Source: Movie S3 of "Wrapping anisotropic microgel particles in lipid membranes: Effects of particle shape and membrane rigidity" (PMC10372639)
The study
A cell-free model system. The authors mix soft core-shell microgel particles (polystyrene core, PNIPMAM shell), spherical or stretched into ellipsoids, with giant unilamellar vesicles (GUVs) of different lipid compositions, and ask how particle shape and membrane properties affect the interaction.

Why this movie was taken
It is one of three time-lapse recordings of ellipsoidal MG2 microgels (long to short axis ratio about 2) with vesicles of the lipid DOPC. Microgels carry Alexa 488 (green); the membrane carries the lipid dye Liss Rhod PE (red). Both channels are overlaid in a single panel. Confocal z-stacks (1 µm steps, 16 µm range) were recorded with each position revisited every 11.9 s, then deconvolved; whether the frames are single planes or projections is not stated. The printed clock runs from 00:00:00 to 00:00:08 (units not stated, apparently h:min:s; this does not match the 11.9 s interval). No scale bar is given.

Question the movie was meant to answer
How do the position and orientation of MG2 particles relative to the vesicle membrane behave over time?

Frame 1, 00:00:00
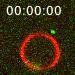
This is a cell-free model of the first step of particle uptake: a single DOPC vesicle meeting soft ellipsoidal MG2 microgels. DOPC forms a fluid bilayer at room temperature, so its lipids flow and the membrane can bend around an attached object without any protein machinery. Whether it does so depends on a balance: adhesion to the PNIPMAM shell favours contact, while bending and stretching the membrane cost energy, and the soft shell can deform too. Shape adds a further choice, because an ellipsoid's flanks are gently curved and its tips sharply curved. Lying flat gives broad contact at low bending cost; standing on a tip or being engulfed requires tighter bending. The movie asks which position and orientation the particles adopt, and whether these last.

At the start, Liss Rhod PE outlines one closed, nearly round vesicle. One Alexa 488 microgel is still free outside: a narrow gap at background level separates it from the bilayer, and its centre lies about a third of a vesicle radius beyond the membrane. Only weak lipid-channel signal coincides with it, as with free microgels in the companion recordings, so bleed-through is likelier than a lipid coat. Its image is nearly round, although a free MG2 lying in plane shows its two-to-one shape in a companion movie; this one probably points partly out of plane or tumbles during acquisition. On the far side, dim, diffuse microgel signal spreads along the membrane, probably one or more particles out of focus.

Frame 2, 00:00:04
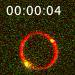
The microgel that was free outside the vesicle now appears to be bound to the DOPC bilayer: its Alexa 488 signal coincides with the Liss Rhod PE contour nearby, with no isolated particle left outside. Brownian motion probably brought the particle into contact, and adhesion between the PNIPMAM shell and the lipids then held it. If this is the same particle, it also ended about 20 degrees around the vesicle from where it hovered, and similar size and brightness support one microgel. A different particle entering the focal plane could look similar. Its spot is only slightly elongated, roughly along the membrane, too weakly to settle how it lies.

On the far side, the diffuse signal has become a compact, bright patch farther along the contour, through sliding on the fluid bilayer or a change of focus. This patch is stretched along the membrane, about 1.6 times longer than wide, yet it is probably not one ellipsoid lying flat: it is about twice the captured microgel's length, wider too, and carries over three times its signal. A small group of adsorbed microgels fits better.

Both signals lie in line with a smooth membrane, without a neck or inward bud. That fits attachment or partial wrapping rather than completed engulfment, but overlap alone cannot give wrapping depth.

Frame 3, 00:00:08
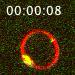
Both microgel signals stay on the DOPC bilayer, and the single captured particle may be turning inward. Its spot keeps the same place around the vesicle but now sits about half a particle width inside the local contour, with its longer axis across the membrane and one end toward the lumen. A tip-on or deeper-wrapped ellipsoid would look like this: in other work, rods wrapped from the side rotate toward perpendicular as wrapping deepens (PMC11025115). The hint is weak, being one faint spot a few pixels wide; membrane motion between channels could contribute. No lipid-coated bud or neck appears, so complete engulfment is not shown.

The opposite patch has brightened and lengthened along the membrane. Its one end stays put while the other extends, so it grows more than it slides. The patch is now over twice as long as a free MG2 and about twice as wide, with several times a single particle's signal. It therefore reads as a group of microgels on the bilayer, with more arriving or entering focus, rather than one ellipsoid rotating onto its flank. Microgel signal hides the membrane beneath it, so local flattening cannot be judged.

The vesicle itself is now slightly oblong, about 12% narrower along the line through the two adhesion sites than across it. Thermal shape fluctuation or a changed focal plane could produce this.

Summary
A fluid DOPC bilayer can capture soft MG2 microgels without protein machinery. Adhesion to the PNIPMAM shell pulls the surfaces together, while membrane bending, membrane tension and shell deformation limit wrapping. The ellipsoid's gently curved flank allows broad contact at lower bending cost than its sharp tip.

At 00:00:00 one microgel was free outside the vesicle, separated from the membrane by a narrow gap, and diffuse microgel signal lay along the opposite side. By 00:00:04 a single-particle signal coincided with the nearby bilayer, consistent with capture, and the opposite signal had become a compact patch too large and bright for one microgel. At 00:00:08 both remained on the membrane. The patch had lengthened along the contour, while the single particle kept its place around the vesicle and reached toward the lumen, apparently with its longer axis across the membrane. The vesicle stayed closed and became slightly oblong, with no visible bud or neck. Attachment or partial wrapping fits best. The printed clock does not match the stated interval, so rates are uncertain.

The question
The movie answers this partly. For position, a microgel signal moves from outside to the membrane between 00:00:00 and 00:00:04 and remains there at 00:00:08, although the particle cannot be followed through the moment of contact. It shifts about 20 degrees around the vesicle during capture, then hardly at all. The opposite signal first appears farther along the contour, then mainly grows at one end.

For orientation, the elongated patch is poor evidence: at 00:00:08 it is over twice the length and about twice the width of a free MG2, so it is probably a group. The single particle looks nearly round outside, weakly elongated roughly along the membrane at 00:00:04 and elongated across it at 00:00:08. One frame cannot show that this pose is real or lasting. In companion Movie S2 a captured microgel lies parallel to the membrane in two consecutive frames, and the authors' supplement reports parallel adsorption, with reorientation into deep wrapping falling outside their time-resolved recordings. Both wrapping depths remain unresolved here.

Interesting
1. The single particle may turn from roughly along to across the membrane between 00:00:04 and 00:00:08. Other work on rods shows side-wrapped particles rotating toward perpendicular as wrapping deepens (PMC11025115), so this could be an early step. Confidence is low: the spot is a few pixels wide and seen once. Faster imaging with finer sampling would test whether tilt and inward displacement proceed together.

2. The vesicle is about 12% narrower along the line joining the two adhesion sites at 00:00:08. Adhesion could draw on its excess area, but thermal undulation or focus could look the same, so confidence is low. Averaging contour shape with and without particles, at controlled membrane tension, would separate these.

3. The patch carries several times a single microgel's signal and grows between frames. Clustering has moderate confidence; growth by recruitment has low confidence, because focus also changes. Theory for soft prolate particles (vesicles) predicts tip-to-tip attraction but side-by-side repulsion when shallowly wrapped (PMC9933614), which could favour a row along the membrane. Calibrating Alexa 488 intensity and resolving the polystyrene cores would count them; faster imaging could show whether they meet on the membrane.

